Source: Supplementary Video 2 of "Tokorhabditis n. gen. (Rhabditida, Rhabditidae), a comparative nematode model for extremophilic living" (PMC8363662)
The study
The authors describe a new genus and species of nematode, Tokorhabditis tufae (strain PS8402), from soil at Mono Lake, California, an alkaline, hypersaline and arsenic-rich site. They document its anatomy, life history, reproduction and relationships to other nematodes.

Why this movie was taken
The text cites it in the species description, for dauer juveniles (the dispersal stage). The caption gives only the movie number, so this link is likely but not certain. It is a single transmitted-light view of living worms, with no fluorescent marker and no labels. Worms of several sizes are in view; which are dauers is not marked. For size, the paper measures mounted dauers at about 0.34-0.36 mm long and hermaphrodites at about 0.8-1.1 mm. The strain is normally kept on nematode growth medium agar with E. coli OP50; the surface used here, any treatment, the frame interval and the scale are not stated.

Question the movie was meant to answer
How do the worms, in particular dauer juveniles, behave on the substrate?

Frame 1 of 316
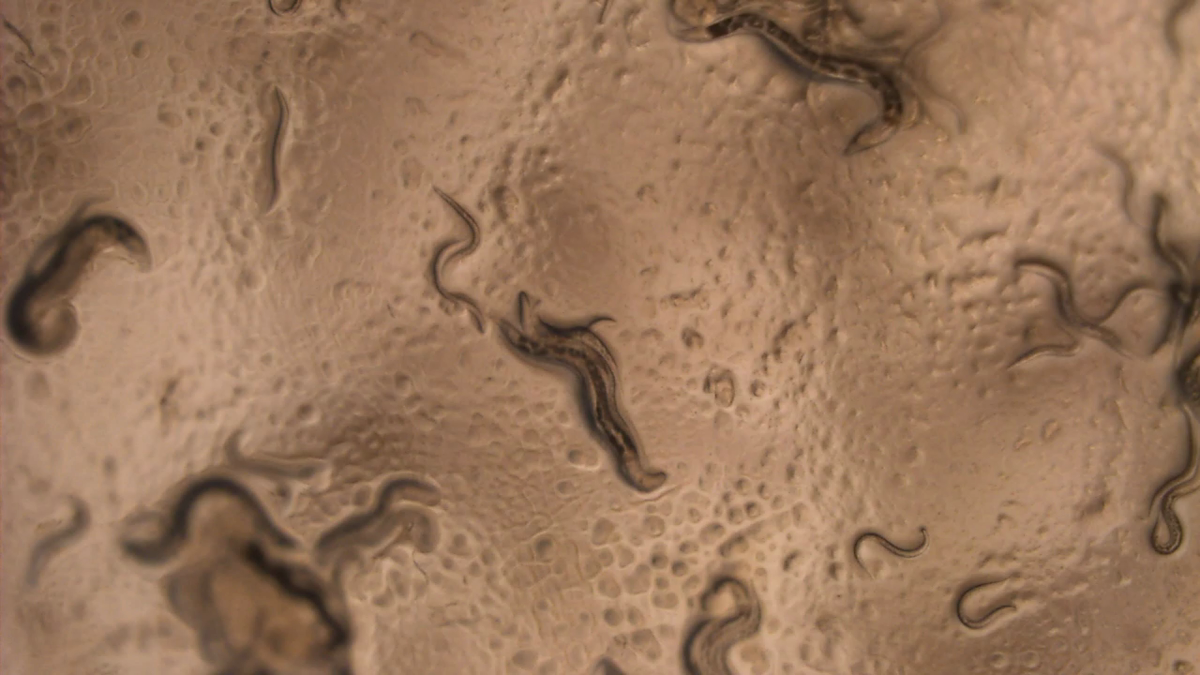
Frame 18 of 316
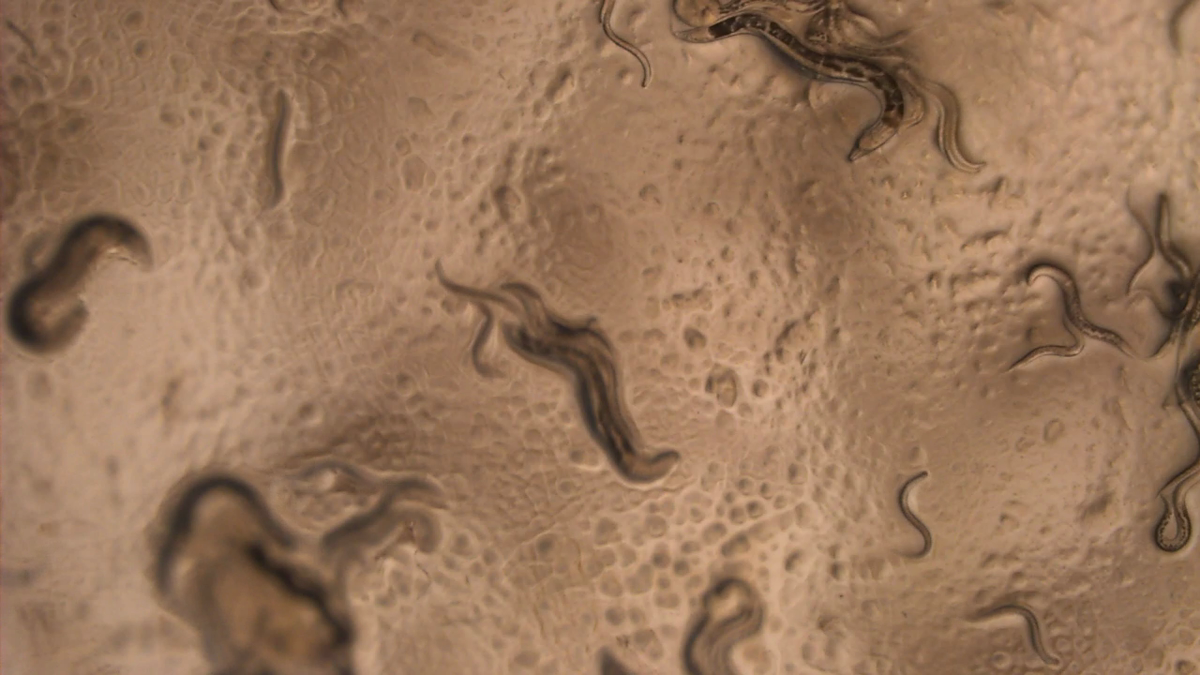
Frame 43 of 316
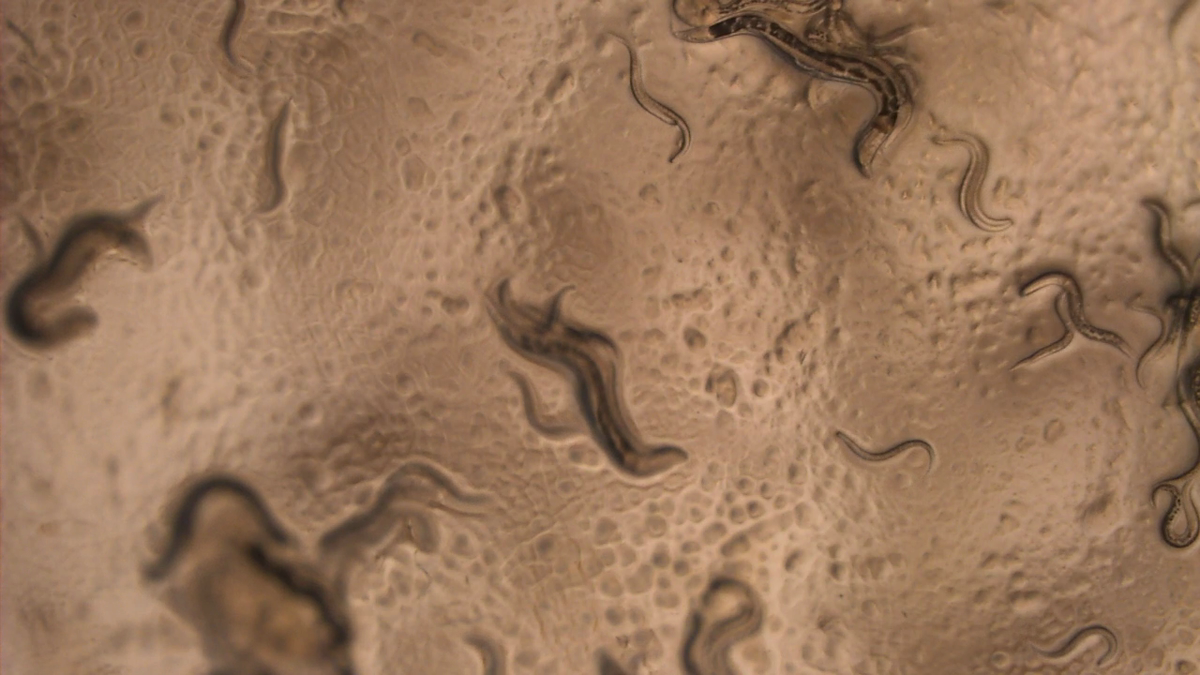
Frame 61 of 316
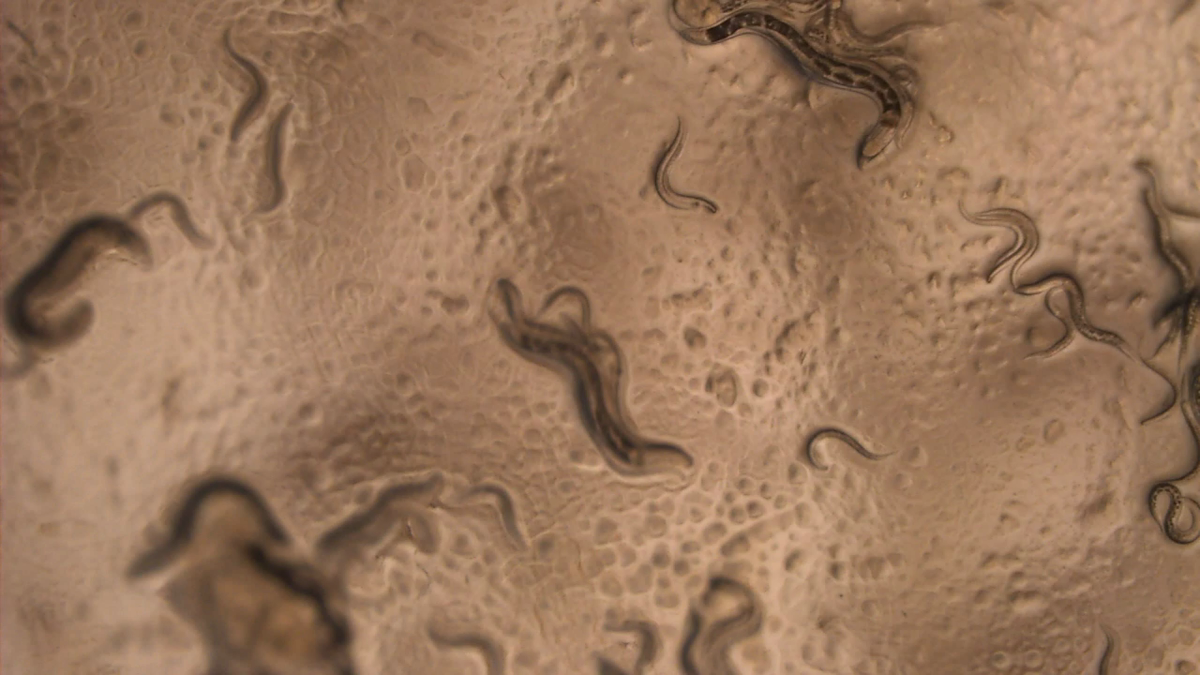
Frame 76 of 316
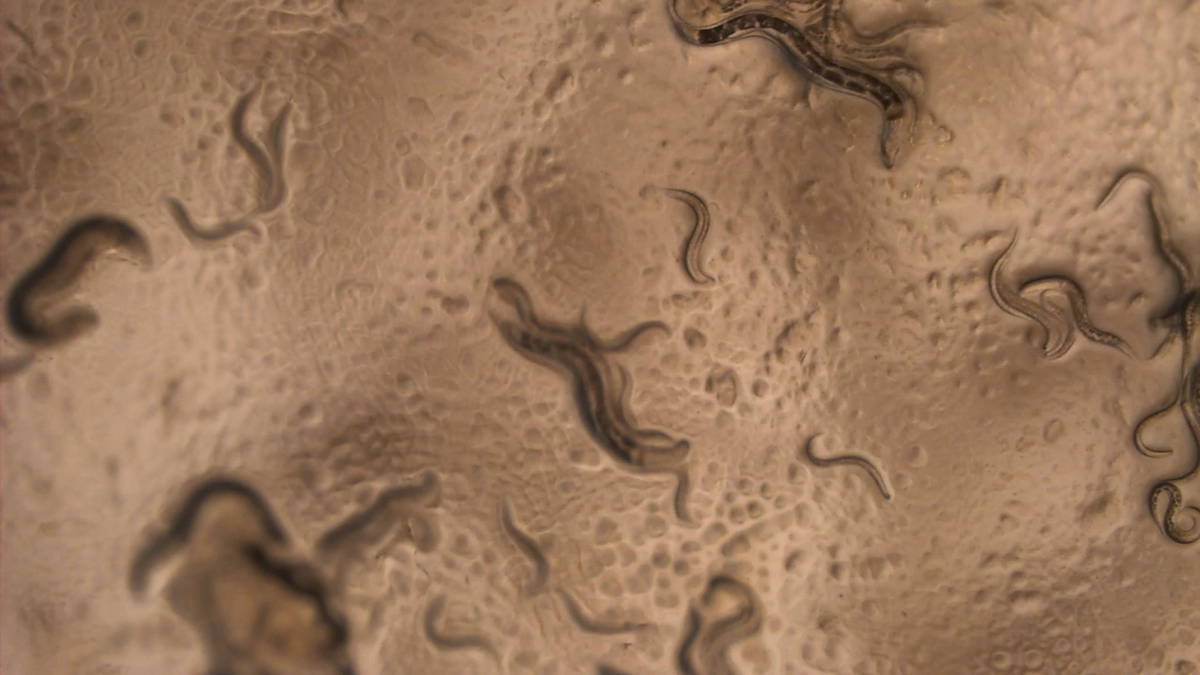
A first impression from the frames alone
Anchored stout worm swings its head in cycles that seem faster during visitor contact and then slow down. Seen: the trunk stays fixed while the gut-free end repeatedly curls and opens. It stays mostly extended from about frame 18 to 82. It then curls near 91-101, opens near 109-118, curls near 127-136, opens near 145-154, curls near 163-181, opens near 190-208, curls near 226-235, opens near 262-280 and folds tightly by 316. The faster part coincides with slender worms at or beside this end (about 64-163), and the cycles lengthen after the last one leaves. Inference: the worm may be responsive but unable or unwilling to crawl, with touch causing a lasting arousal that fades. The notes treated each curl as an isolated flex. Established knowledge: some old C. elegans move only the head or tail. The frame interval is unknown, the sheets are sparse, and an overlapping slender body may hide the true bend around 100-136.

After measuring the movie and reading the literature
Stay-put worm slowly sweeps its head
One stout worm that stays in place sweeps its head in cycles that grow longer through the movie, but its sweeps speed up again with no visitor at its head, so whether the touch of other worms drives this cannot be told from one animal.

What cannot be tested comes first. The claim that touch excites this worm needs a contact-free period, repeated touches and several animals. The movie gives one worm, a companion along its trunk for most of the time, and other worms at its rear later. The cause therefore stays open.

What is seen: slender juveniles, probably the dauers the paper describes, crawl on NGM agar among stouter worms that stay put. In 1 of 1 central worm, the gut-free end bends to and fro. Zooms show it is one continuous body, with visitors crossing as separate worms. The tip is farthest out at 67, 114, 154, 202 and 271 and most curled at 97, 136, 177 and 234; a tracker seeded from the hand marks agrees within six frames. Half-swings last 30, 17, 22, 18, 23, 25, 32 and 37 frames. The reader was right that cycles are shortest in the middle and lengthen later, and the lengthening is nearly steady. The trunk is not wholly fixed: the head-gut junction shifts about 33 pixels.

For touch: tip speed rises from 0.42 to 1.70 pixels per frame as the first visitor emerges, the quickest half-swing meets the second visitor, and the reader's window of 60-163 is faster than the rest (1.67 against 1.32; 3% of time shifts do as well). But that window was picked after viewing, and the contrast rests mostly on a quiet opening. Against touch: limited to frames with a visitor at the head, the difference is matched by 32% of shifts. Speed climbs back to about 2 at 224-250 with no visitor at the head, although worms then touch the rear. Longer cycles there are wider sweeps, not weaker ones.

Two of two other stay-put worms viewed closely also bend their heads. The one that was measured swings through tens of degrees with nothing at its head, though slender worms still lie along its rear. So head contact is not required for swinging in that worm. Free crawlers keep cycles of about 22-33 frames, with bend-to-bend values up to 39; a small slowing of the whole scene cannot be excluded.

I favour spontaneous head bending in a worm that is not travelling. Head rhythm without the rear following is known in C. elegans, as is arousal after taps. The source passages, legends, Table S1 and Fig. 1 say nothing about it. What remains is a small description from one animal.

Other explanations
1) Touch arousal that outlasts contact and fades (about 15%). For: onset, shortest swings and later lengthening fit in time; in the right-hand worm a fast turn (134 to 61 deg, 168-192) also came with slender worms beside it. Against: one bout in 1 worm; contact test 32% of shifts; speed at 200-250 is as high as in the window; contact never fully ends.
2) Passive pushing by visitors and companion (about 10%). For: the head opens as visitor 2 crosses it; the companion's end lies in the curl from about 88. Against: wide swings continue after visitor 2 leaves, though the companion remains.
3) Other causes, such as a mild slowing of the whole scene or damage with age (about 10%). One clean crawler held about 30 frames per cycle from 186 to 306, and a second showed 30-31 (236-267, 220-250), but a third showed 22-29 at 195-260 and an earlier one about 24 by eye (84-108). A small scene-wide slowing is therefore not excluded; one large enough to double the half-swing is not seen in these 4 crawlers. Ageing: no data.
Separate question, not in the sum: blocked crawling (about 30%). For: the anterior bend deepens and the junction shifts 33 px. Against: no backward-travelling wave was measured.
Rejected: bends of the overlapping slender worm.

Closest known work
Nearest opened: PMC5780042 (passages). Same: in C. elegans, head and tail can oscillate separately, and uncoupling the posterior slows head oscillation. Differs: optogenetic or lesion uncoupling; different species.
PMC6162336 (opened, passages): taps raise C. elegans forward speed for up to 120 s. Same: touch followed by more movement. Differs: controlled stimulus, many animals, whole-body speed.
PMC3614513, PMC8932558 (not opened; abstracts): touch-evoked escape programmes; related only.
Old C. elegans moving only head or tail: established knowledge; the searches did not return the original paper.
Left as new: only a description of uneven, lengthening head sweeps in 1 stay-put Tokorhabditis worm.

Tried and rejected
Polar kymograph: cluttered by the companion, used only as a guide. First free-worm tracker: threshold too strict, one stationary object found; next stopped on a code error; third worked, but many tracks are parts of adults or ghosts, so only clean crawlers were used. Trunk patch registration: jumps up to 18 px, discarded. My first view, that cycle length varied by chance, was dropped after the half-swing list showed a nearly steady lengthening. A comparison across adults of cycle length against contact was not possible: only one control was traced, by hand, with about one cycle. Frame rate unknown, so no seconds.

